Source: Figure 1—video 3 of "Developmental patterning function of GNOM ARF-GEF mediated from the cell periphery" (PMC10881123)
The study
GNOM (GN) is a regulator of ARF small GTPases, which act in membrane trafficking, and is needed for plant developmental patterning. The authors image fluorescent GN in living Arabidopsis thaliana seedlings to ask where in the cell it acts, and compare it with its close relative GNL1 and after treatment with Brefeldin A (BFA), a chemical ARF-GEF inhibitor.

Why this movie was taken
It is the mock-treated control for a movie of seedlings given 50 µM BFA for 1 h. It shows epidermis of an etiolated (dark-grown) hypocotyl, filmed by TIRF microscopy, which detects fluorescence at the plasma membrane and in the cytosol directly beneath it. Single greyscale panel: GN-GFP, expressed from the GN promoter. The line also carries VAN3-mRFP, not shown here. Frames are 1 s apart; the printed clock (min:s) runs from 00:01 to 01:40. Scale bar 10 µm.

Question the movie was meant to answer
Without the inhibitor, how is GN-GFP distributed near the cell surface, and how does its signal behave over time?

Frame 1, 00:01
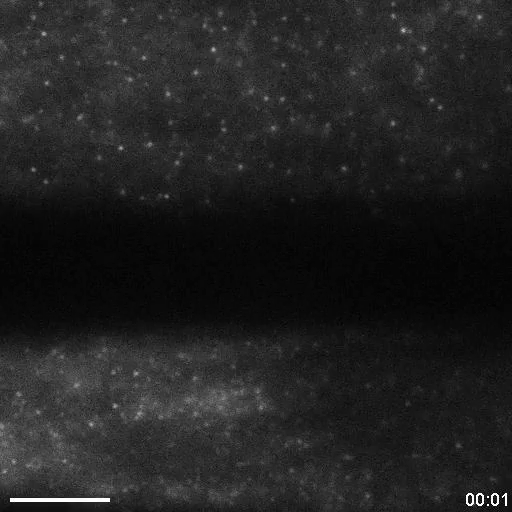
GNOM (GN) activates ARF GTPases by exchanging their GDP for GTP. Active ARF inserts into the membrane and recruits coat proteins and other effectors that drive trafficking. ARF-GEFs generally cycle between a soluble cytosolic pool and membranes, so GN-GFP should report both pools. BFA traps sensitive ARF-GEFs in an unproductive complex with ARF-GDP. These mock-treated cells therefore show where GN sits, and how long it stays there, when that cycle is not blocked.

In this first frame, GN is concentrated in many small, separate sites at or just beneath the outer plasma membrane of two elongated epidermal cells. Dozens of near-diffraction-limited puncta of unequal brightness are scattered across the upper cell, so the sites probably carry different amounts of GN. The haze between them fits cytosolic GN. The lower cell has puncta too, along with broader bright patches, probably cytoplasm or endomembranes pressed close to the surface, although uneven TIRF illumination could contribute. The dark band between the cells is best read as surface curving away or a recessed cell file beyond TIRF reach, not as cells lacking GN.

One frame cannot separate stable membrane structures from moving vesicles or Golgi bodies passing by; persistence and movement over the next 100 s will help.

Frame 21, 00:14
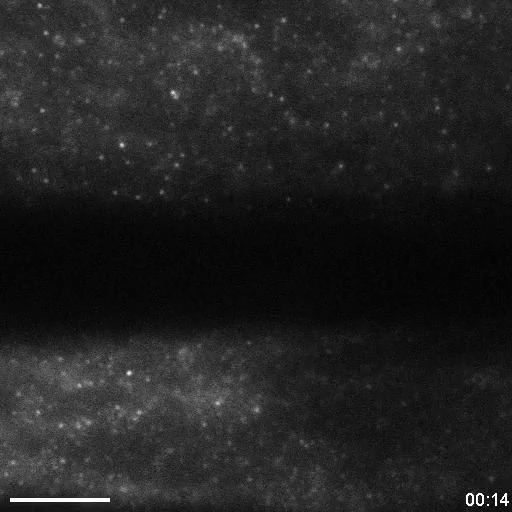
GN now appears to occupy two kinds of compartment: discrete sites that can stay put for many seconds, and a deeper, mobile pool. In the upper cell, several puncta near its lower margin keep almost the same positions for the whole 13 s, which suggests they are anchored at or near the plasma membrane, since freely drifting vesicles should have moved away.

Their GN content is not fixed. In the lower cell, one persistent punctum brightens by about 7 s, then shifts by less than 1 µm; a neighbour peaks at 5–8 s and then declines slowly in place, and a third flares at 11–13 s to become the brightest in that cell before halving at 14 s. Photobleaching cannot explain the gains, so GN is probably being recruited and released, although small movements in depth would also change TIRF brightness.

The deeper pool includes a recognisable body. In the upper cell, GN outlines a ring about 1.8 µm across from 9 to 13 s, which shifts by less than 1 µm before losing its outline. Its size and rim labelling would suit a Golgi body pausing near the surface, but no marker confirms this. The broad haze rearranges in both cells, with clustered patches emerging in the upper one, probably streaming cytoplasm or endomembranes.

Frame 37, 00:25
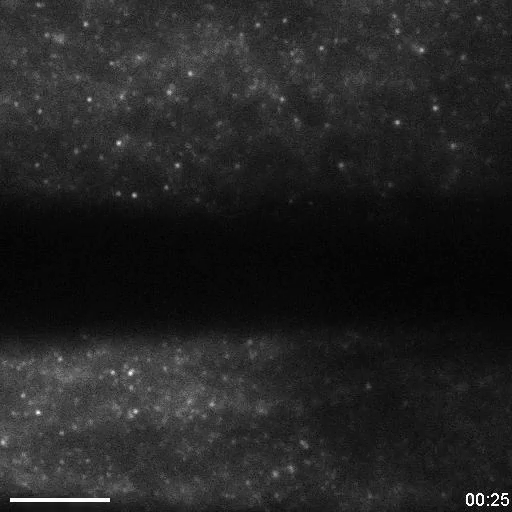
GN keeps loading and unloading at individual sites while some sites stay in place, so the stable feature seems to be the structure rather than its GN content. In the lower cell, the bright punctum near the upper margin stays within about 0.2 µm for all 11 s. Another to its lower left, moderately bright at 14 s, gains more than half again by 21 s and is still as bright at 25 s. A third, between them, flares at 20–22 s and is much dimmer by 23–24 s. This third site lies within about 0.2 µm of the one that peaked at 5–8 s, so the same place has now been strongly loaded twice.

These sites, only a few micrometres apart, change out of step, so a shared focus or illumination shift is unlikely. Site-by-site recruitment and release of GN, probably from the cytosol, would fit, although overlapping vesicles or local depth changes could mimic it.

The upper cell also mixes long-lived sites with turnover: several puncta hold position, while others fade or newly appear. Beneath them, the haze shifts within seconds, supporting a separate, more mobile deeper pool.

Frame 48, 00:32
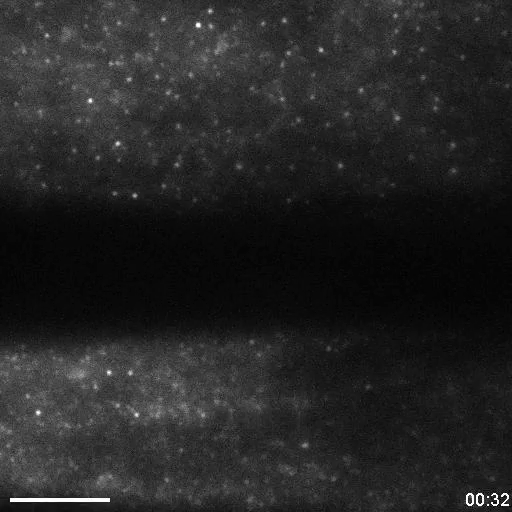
A GN site can lose signal and regain it without moving, which supports a lasting structure whose GN content turns over. In the upper cell, one punctum dims within a second or two after 25 s, recovers by 31 s and is brightest at 32 s, all at the same spot. A neighbour about 5 µm away stays bright and fixed throughout, so a focus change across the cell is unlikely. Release and renewed recruitment of GN would explain this, although local movement in depth, or a second vesicle at the same place, could too.

Other sites follow separate courses. A punctum nearer the lower margin fades in place, while a very bright one appears near the upper edge between 29 and 31 s, either by rapid loading or by arrival of an already loaded structure. In the lower cell, the site that had brightened by 21 s remains bright. Anchoring is not absolute: one of the paired margin puncta shifts about 0.4 µm.

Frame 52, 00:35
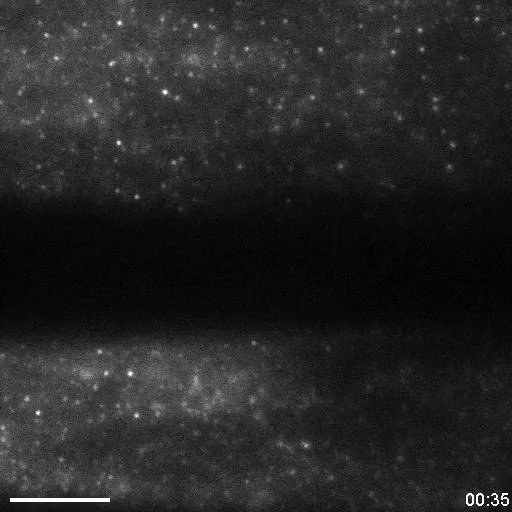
GN continues to exchange site by site, and a single site can pass through more than one such cycle. In the upper cell, the punctum that had dimmed and recovered by 32 s stays bright until 34 s, then drops sharply by 35 s in the same place, while its fixed neighbour 5 µm away remains bright. Repeated release and recruitment at a lasting structure would explain this, though up-and-down movement within the TIRF field could too.

Gains are also fast and local: two sites in the upper cell become bright within about a second, one by 34 s and another by 35 s. In the lower cell, two puncta 2 µm apart reverse rank: the left one dims and shifts about 0.3 µm, while the right one brightens in place. Another nearby punctum holds still and bright.

The haze beneath is rearranged over the same 3 s, with patches dispersing and re-forming, as expected for streaming cytoplasm or endomembranes.

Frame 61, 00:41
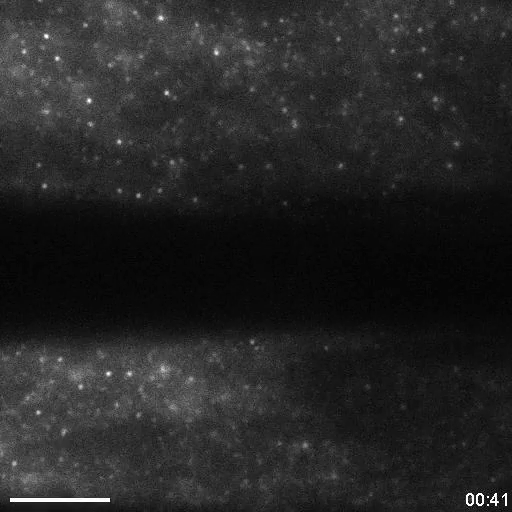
GN content is adjusted at sites that stay put, and the long-lived "fixed neighbour" of the earlier notes varies too: it loses about a third of its signal between 35 and 37 s, then fluctuates around that level until 41 s at the same spot. Even a steadily bright site therefore probably holds a replaceable GN load, although slight movement in depth is not excluded. Nearby, another upper-cell punctum does the opposite, brightening in place through 41 s, so no shared focus change or bleaching explains both. A third, which has held its place since the first frame, doubles its signal within a second at 40 s and keeps it, so GN can load abruptly onto a structure that was already labelled.

Lifetimes differ widely. One punctum in the same region is present from 37 to 39 s and gone by 41 s, while the row along the cell's lower margin persists throughout. One weak member of that row brightens at 36 s and stays, and a faint one further along rises briefly at 40 s. In the lower cell, the left of the paired puncta regains signal as the right one dims.

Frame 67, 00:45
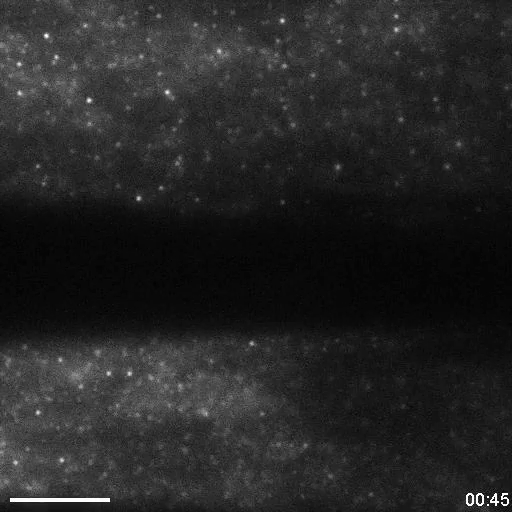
The surface sites and the deeper GN pool now separate clearly. In the lower cell, the paired puncta hold their places for all 4 s while the haze beside them is redistributed: a fuzzy patch next to them, visible until about 43 s, has dispersed by 45 s, and diffuse signal now extends further along the cell. Cytoplasm or endomembranes streaming past sites anchored at the membrane would explain this.

Loading and unloading continue at individual sites. A punctum just below the pair stays bright from 42 to 44 s, then dims in place within a second. A faint site deeper in that cell brightens sharply between 43 and 44 s and remains bright. In the upper cell, two sites hold steady while the long-followed "fixed neighbour" loses about half its signal by 43 s without leaving its place. A margin punctum brightens for about a second at 44 s, and another, already present, shifts about 0.3 µm between 43 and 44 s, so anchoring probably allows some slack, though a second structure could replace the first.

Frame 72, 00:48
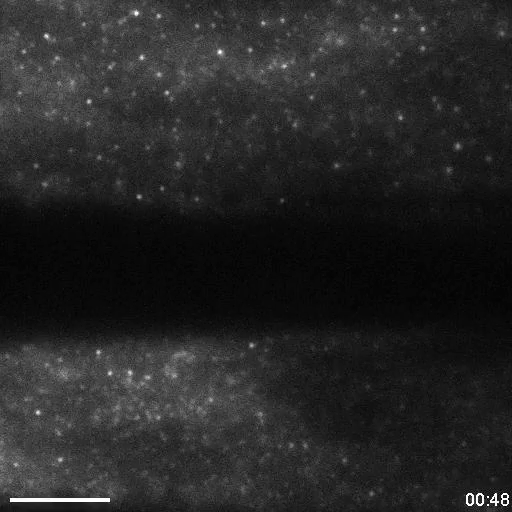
GN rises and falls at one site within about two seconds, without emptying it. In the lower cell, a punctum below and to the side of the long-lived pair first becomes distinct at 45–46 s, doubles at 47 s and is back to about half by 48 s, with no visible movement. A brief burst of recruitment followed by partial release would explain this, although a vesicle approaching and leaving in depth could look the same. The pair stays about 2 µm apart throughout, so the surrounding membrane has not shifted, and another site brightens as the flaring one fades.

The upper cell shows the same independence: one punctum near its upper edge becomes prominent by 47–48 s and another fixed one brightens, while two near the side fade.

The deeper pool also reorganises. By 48 s, a curved patch about 3 µm across has emerged near the lower cell's upper margin. It is too large for a single surface site, and is probably endomembrane or a cluster of small bodies brought into TIRF range.

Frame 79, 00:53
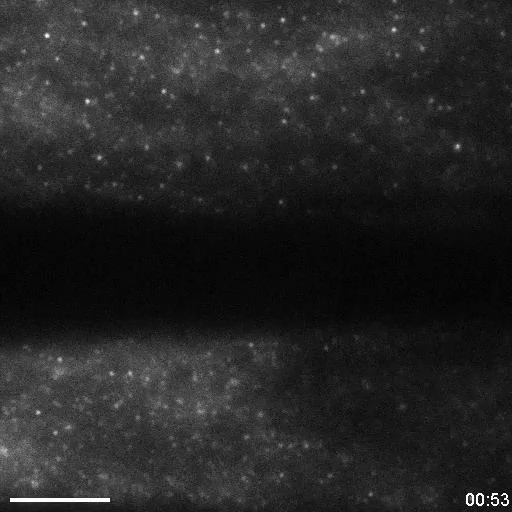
GN at the long-lived pair in the lower cell turns over at each site separately. The right member dims by 49 s while the left stays bright; by 50 s the left has nearly faded and the right has recovered, and by 52 s both are visible again about 2 µm apart. Retained positions with opposite changes fit GN release and reloading at lasting structures, although local depth movement remains possible. A punctum nearer that cell's side stays put and bright throughout, so loads are evidently held for different lengths of time.

Nearby, another site gains signal to a peak around 51 s, then drops within a second. In the upper cell, several sites persist, two of them shifting by about 0.3 µm, while one in the lower-margin row has largely faded and a faint one above it has brightened.

The curved patch seen at 48 s is gone by 49 s, supporting a mobile body passing beneath the surface rather than an anchored membrane domain.

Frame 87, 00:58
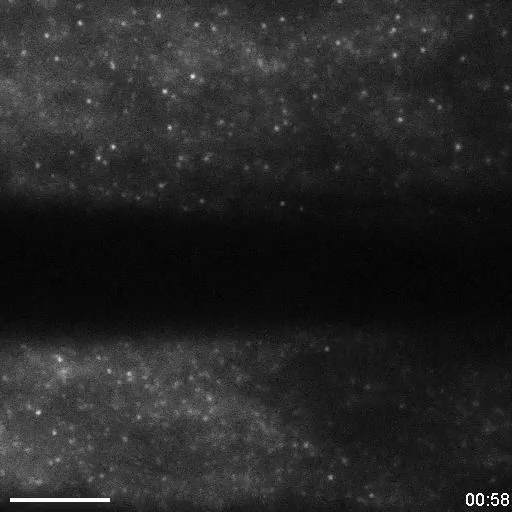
GN continues to load and unload at the lower cell's long-lived pair, again out of step. The left member brightens by 55 s and stays bright to 57 s, while the right one is dim; by 58 s the left has dropped and the right has recovered. Both stay about 2 µm apart, with only slight drift. Repeated reversal favours exchange of GN at lasting structures, though small depth movements still cannot be excluded. The steady site nearer that cell's side again keeps both its place and its signal.

In the upper cell, one punctum turns bright between 56 and 57 s and holds. Another appears by 58 s within 2 µm of an older site that has dimmed but remains in place.

The deeper pool is not uniformly mobile. A fuzzy patch beside a fixed lower-cell punctum lingers for all 5 s while haze elsewhere rearranges. It may be endomembrane pausing near the surface; plant Golgi bodies are known to move in this stop-and-go way.

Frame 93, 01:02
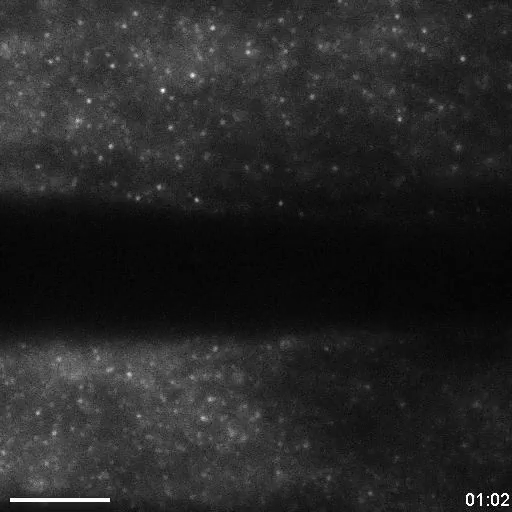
GNOM at the lower cell's long-lived pair trades load once more. The right member flares at 59 s and declines through 62 s without measurable movement, while the left nearly disappears at 60 s and recovers by 62 s. Two sites deeper in that cell also cycle: one, faint at 58 s, is bright by 59 s and then partly fades; another dims at 61 s and brightens again by 62 s. These staggered changes at fixed positions favour local GN exchange, with small depth movements still possible.

The lower cell's "steady" site near its side now dims too, while remaining visible, so its long hold was probably a slow phase of turnover rather than permanent binding. In the upper cell, one bright site stays loaded, while a lower-margin punctum shifts about 0.5 µm by 60 s and then holds.

The fuzzy patch that had lingered until 58 s disperses, and broader haze re-forms there by 62 s, consistent with paused endomembrane or cytoplasm moving on.

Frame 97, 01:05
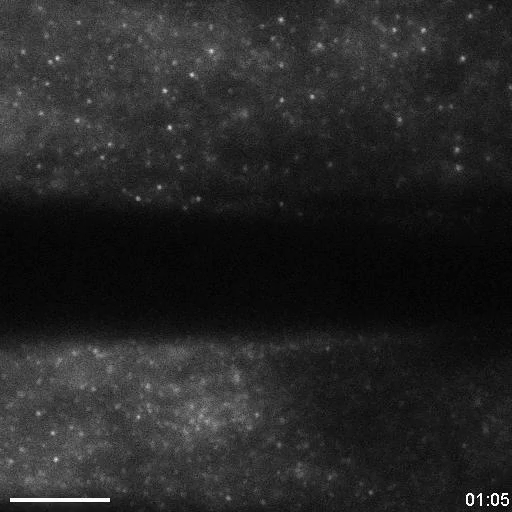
GN in the deeper pool gathers beneath one part of the lower cell's surface. By 63 s a granular patch forms about midway across that cell's visible surface, spreads by 64 s to roughly 6–7 µm, and is still there at 65 s with several fine puncta inside it. Its size and grain suggest a cluster of small endomembranes plus cytoplasm, brought close by streaming. Surface sites inside it are hard to follow because this background lowers their contrast.

Outside the patch, GN keeps exchanging at fixed sites. At what appears to be the long-lived pair, the right member drops by 63 s and both are weak at 65 s, so the pair does not simply alternate; unloading at each is probably independent. Deeper in that cell, one site flares at 65 s while two neighbours hold position. In the upper cell, one site brightens by 63 s and stays loaded, and several lower-margin sites persist, so the streaming has not displaced these sites.

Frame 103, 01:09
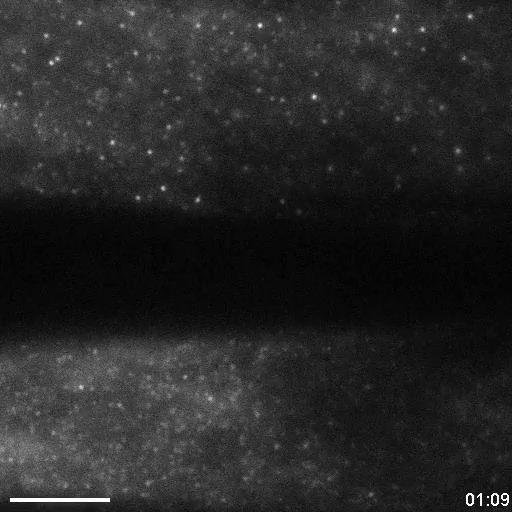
GN leaves neighbouring sites at separate moments and loads others, as the granular body beneath the lower cell's surface breaks up. Two bright sites deeper in that cell unload about a second apart: one drops by 67 s but remains faintly visible in place, while the other stays bright until 67 s and is lost in the haze by 68 s. Two closer sites, about 1 µm apart, also diverge: the left brightens by 67 s and stays loaded, while the right drops by almost half between 68 and 69 s. Independent GN exchange fits best, though small depth movements could contribute.

The granular patch spreads into diffuse haze by 69 s, as streaming cytoplasm and endomembranes would. One site within it stays put, brightening to a peak at 68 s, so a surface-anchored structure probably lay among the moving material. This is also the place that flared at 47 s, which favours one lasting structure loaded more than once.

In the upper cell, one punctum holds its load throughout and another loads sharply by 68 s, while two others dim in place.

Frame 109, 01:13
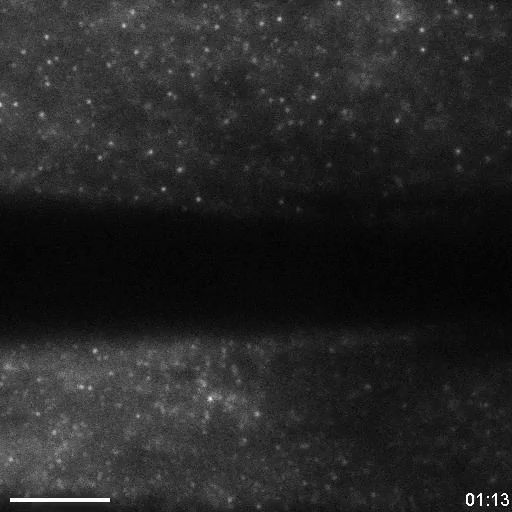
GN settles into a more even distribution between the two close sites in the lower cell. The left one peaks at 70 s and then dims, while the right one, weak at 69 s, gains signal until the two roughly match at 72–73 s. They stay about 1 µm apart, so GN content changes more than position. Direct transfer between them cannot be judged; separate exchange with the cytosol is simpler. A nearby site closer to that cell's margin loads by 70–71 s and holds.

In the upper cell, a lower-margin punctum peaks at 70 s, loses about half its signal at 71 s and regains a little in place by 73 s, while a neighbour stays bright. Near the edge of the view, one site dims by 70 s as another about 1 µm away brightens. Partial release and reloading fit, though small depth movements remain possible.

The deeper pool gathers again: clustered patches emerge by 72 s beside the lower-cell site that had persisted within the granular material. That site remains in place and brightens from 71 s, but overlapping endomembranes may contribute.

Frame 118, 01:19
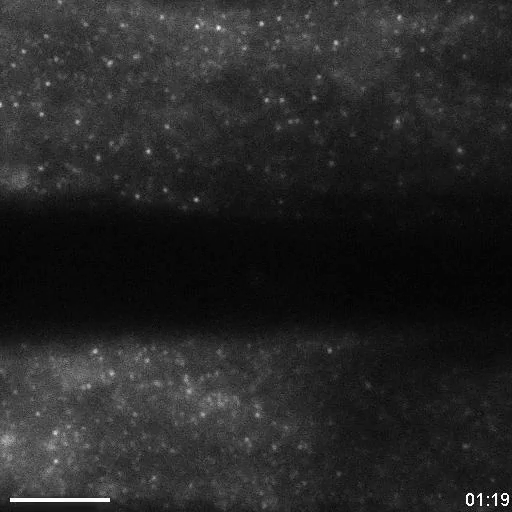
GN unloads from a site that had held it for several seconds, while deeper GN remains close beneath. In the lower cell, the bright punctum within the granular material stays in place through 75 s, but is no longer distinct by 77 s, although a grainy cluster persists there through 79 s. Release from the surface site would fit, but retreat in depth or masking by the haze remains possible.

Other lower-cell sites load on their own schedules. Two nearer that cell's side, about 3 µm apart, are both bright from 77 s and hold. Another doubles at 78 s and is still distinct at 79 s; it lies where the left member of the long-lived pair sat before it became weak at about 60 s, so GN may be returning to the same structure. A site near the upper margin stays loaded throughout.

In the upper cell, one site is bright by 77 s and a neighbour 2 µm away catches up by 79 s, while a lower-margin site fades. A fuzzy body about 2–3 µm wide also emerges near that margin and changes shape between 78 and 79 s, probably a mobile endomembrane cluster rather than one surface site.

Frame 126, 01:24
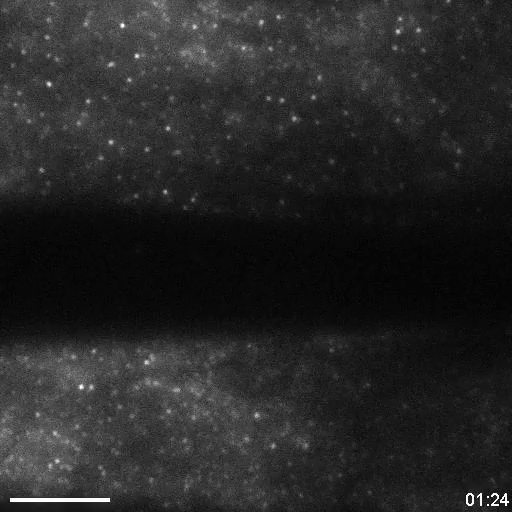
GN loads strongly at the two close sites in the lower cell. Both are weak at 79 s, visible about 1 µm apart by 81 s and bright by 82 s; the left then rises further while the right levels off at about two-thirds of it through 84 s. Separate GN recruitment and release fits, though small depth movements could contribute. A site nearer that cell's margin stays fixed, peaks around 82 s and remains loaded as a second site appears within 1 µm. The two side sites keep their places and most of their signal through 84 s, so holding GN for several seconds is also common.

In the upper cell, two conspicuous sites near the upper edge peak at 79–80 s and then dim in place, the brighter one by about half at 81 s. Along the lower margin, one site gains a little by 81 s and holds while another fades.

The fuzzy body near that margin disperses by 81 s, and the lower cell's grainy cluster breaks up and re-forms as an elongated, curving band by 84 s. This fits mobile endomembranes and cytoplasm beneath the more stationary surface sites.

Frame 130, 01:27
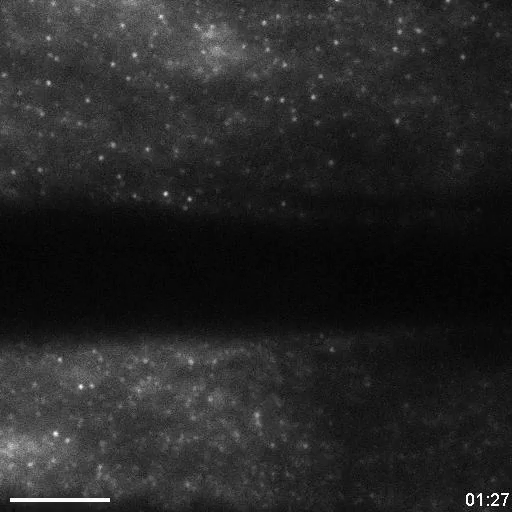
GN keeps its hold at the lower cell's two close sites while other sites load and empty around them. The left member stays bright through 87 s and the right stays weaker but visible, still about 1 µm apart, so not every site turns over within a few seconds. The pair nearer that cell's margin dims by 85 s. Two sites not distinct at 84 s load by 86 s and hold, and one of the deeper sites brightens in place from 86 s while a neighbour about 3 µm away fades. Gains and losses this close together fit local GN recruitment and release, with small depth movements still possible.

In the upper cell, a row of three sites and one lower-margin site hold position and signal, whereas a bright site near the upper edge stays loaded until 86 s and then drops by almost half within a second.

The deeper pool moves faster, and in both cells at once. The lower cell's curving band disperses while a much brighter hazy mass, several micrometres wide, builds at that cell's side by 86–87 s. An upper-cell patch stretches by 86 s, then gathers into a grainy cluster roughly 6 µm across by 87 s. Streaming endomembranes and cytoplasm probably form both.

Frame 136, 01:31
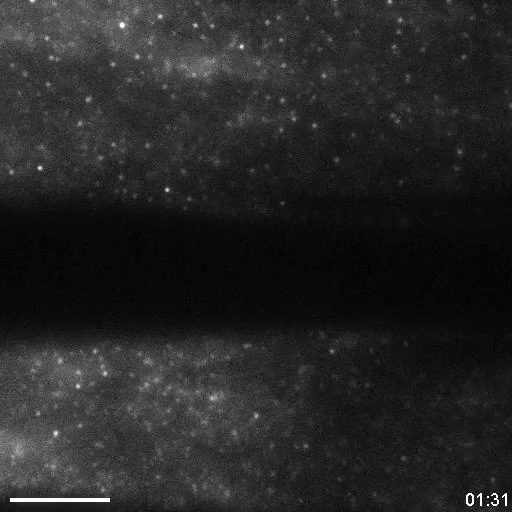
GN keeps renewing its load at individual sites, even where an anchored structure seems to persist. In the lower cell's close pair, the left member dims at 88–89 s, recovers by 90 s and drifts about 0.3 µm, while the right fades and is no longer distinct at 91 s. One deeper site holds its signal throughout as its neighbour, about 1.4 µm away, empties gradually. A new site loads within a second at 91 s, about 3 µm from the pair. Local GN binding and release fits best, though small depth movements could add to it.

In the upper cell, one site near the upper edge flares at 89 s, dips at 90 s and is brightest at 91 s, all in place. Along the lower margin, one punctum stays loaded but creeps about 0.4 µm, while its neighbour falls more slowly, to about half by 91 s.

The deeper masses recede in both cells. The upper cell's grainy cluster flattens into a narrow band by 91 s, and the hazy mass at the lower cell's side weakens from 89 s, probably as streaming endomembranes and cytoplasm move on.

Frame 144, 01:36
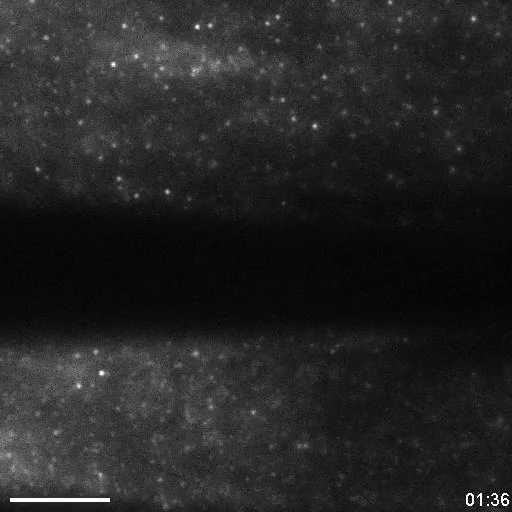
GN loads one lower-cell site heavily and keeps it loaded while its neighbours vary. That punctum, near the cell's upper margin and newly loaded at 91 s, is fully bright by 92 s and holds through 96 s, drifting only about 0.3 µm. A neighbour nearly 3 µm away is bright at 93 s, dims by 94 s and recovers by 96 s in place. A deeper site fades progressively, and another site flares at 95 s and loses half its signal a second later. That flare lies within about 0.3 µm of the place that was loaded at 5–8 s and 20–22 s, so one site may still be in use after a minute and a half. GN release and renewed recruitment at separate sites still fit best, with small depth movements not excluded.

In the upper cell, a site near the upper edge peaks around 95 s as its neighbour catches up by 96 s, and two lower-margin sites are clearly loaded by 95 s.

The deeper pool changes shape faster. In the lower cell, rounded bodies roughly 1.5–2 µm across come into view at 94 s and rearrange by 96 s. Their shape and mobility suggest Golgi, where GN is reported to reside mainly (PMC8748900), but no Golgi marker confirms this.

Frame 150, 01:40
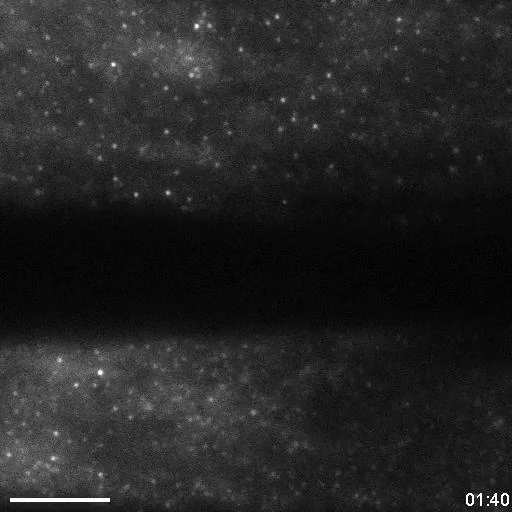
GN ends the movie still exchanging site by site at the surface, with no sign of the puncta running down or merging. In the upper cell, one site flares at 97 s and dims steadily afterwards, while another about 4 µm away is dim at 97 s, bright at 98–99 s and weaker by 100 s, both in place. Meanwhile two lower-margin sites about 3 µm apart stay loaded throughout. In the lower cell, the heavily loaded punctum also keeps its signal, and a site about 4 µm away reloads by 99 s at the place where one sat beside the lingering fuzzy patch at 53–58 s.

The deeper pool still moves separately: the upper cell's elongated patch becomes rounder, and a faint streak forms nearer the lower margin by 100 s, probably endomembranes and cytoplasm.

Across 100 s, GN therefore occupies discrete, often stationary surface structures above a mobile pool. About a dozen sites can be followed from the first second to the last, brightening and dimming but rarely emptying; many more last only seconds. Repeated binding and release of GN would explain this, but the identity of the sites and the contribution of depth movements remain unresolved. This is the unblocked baseline for BFA.

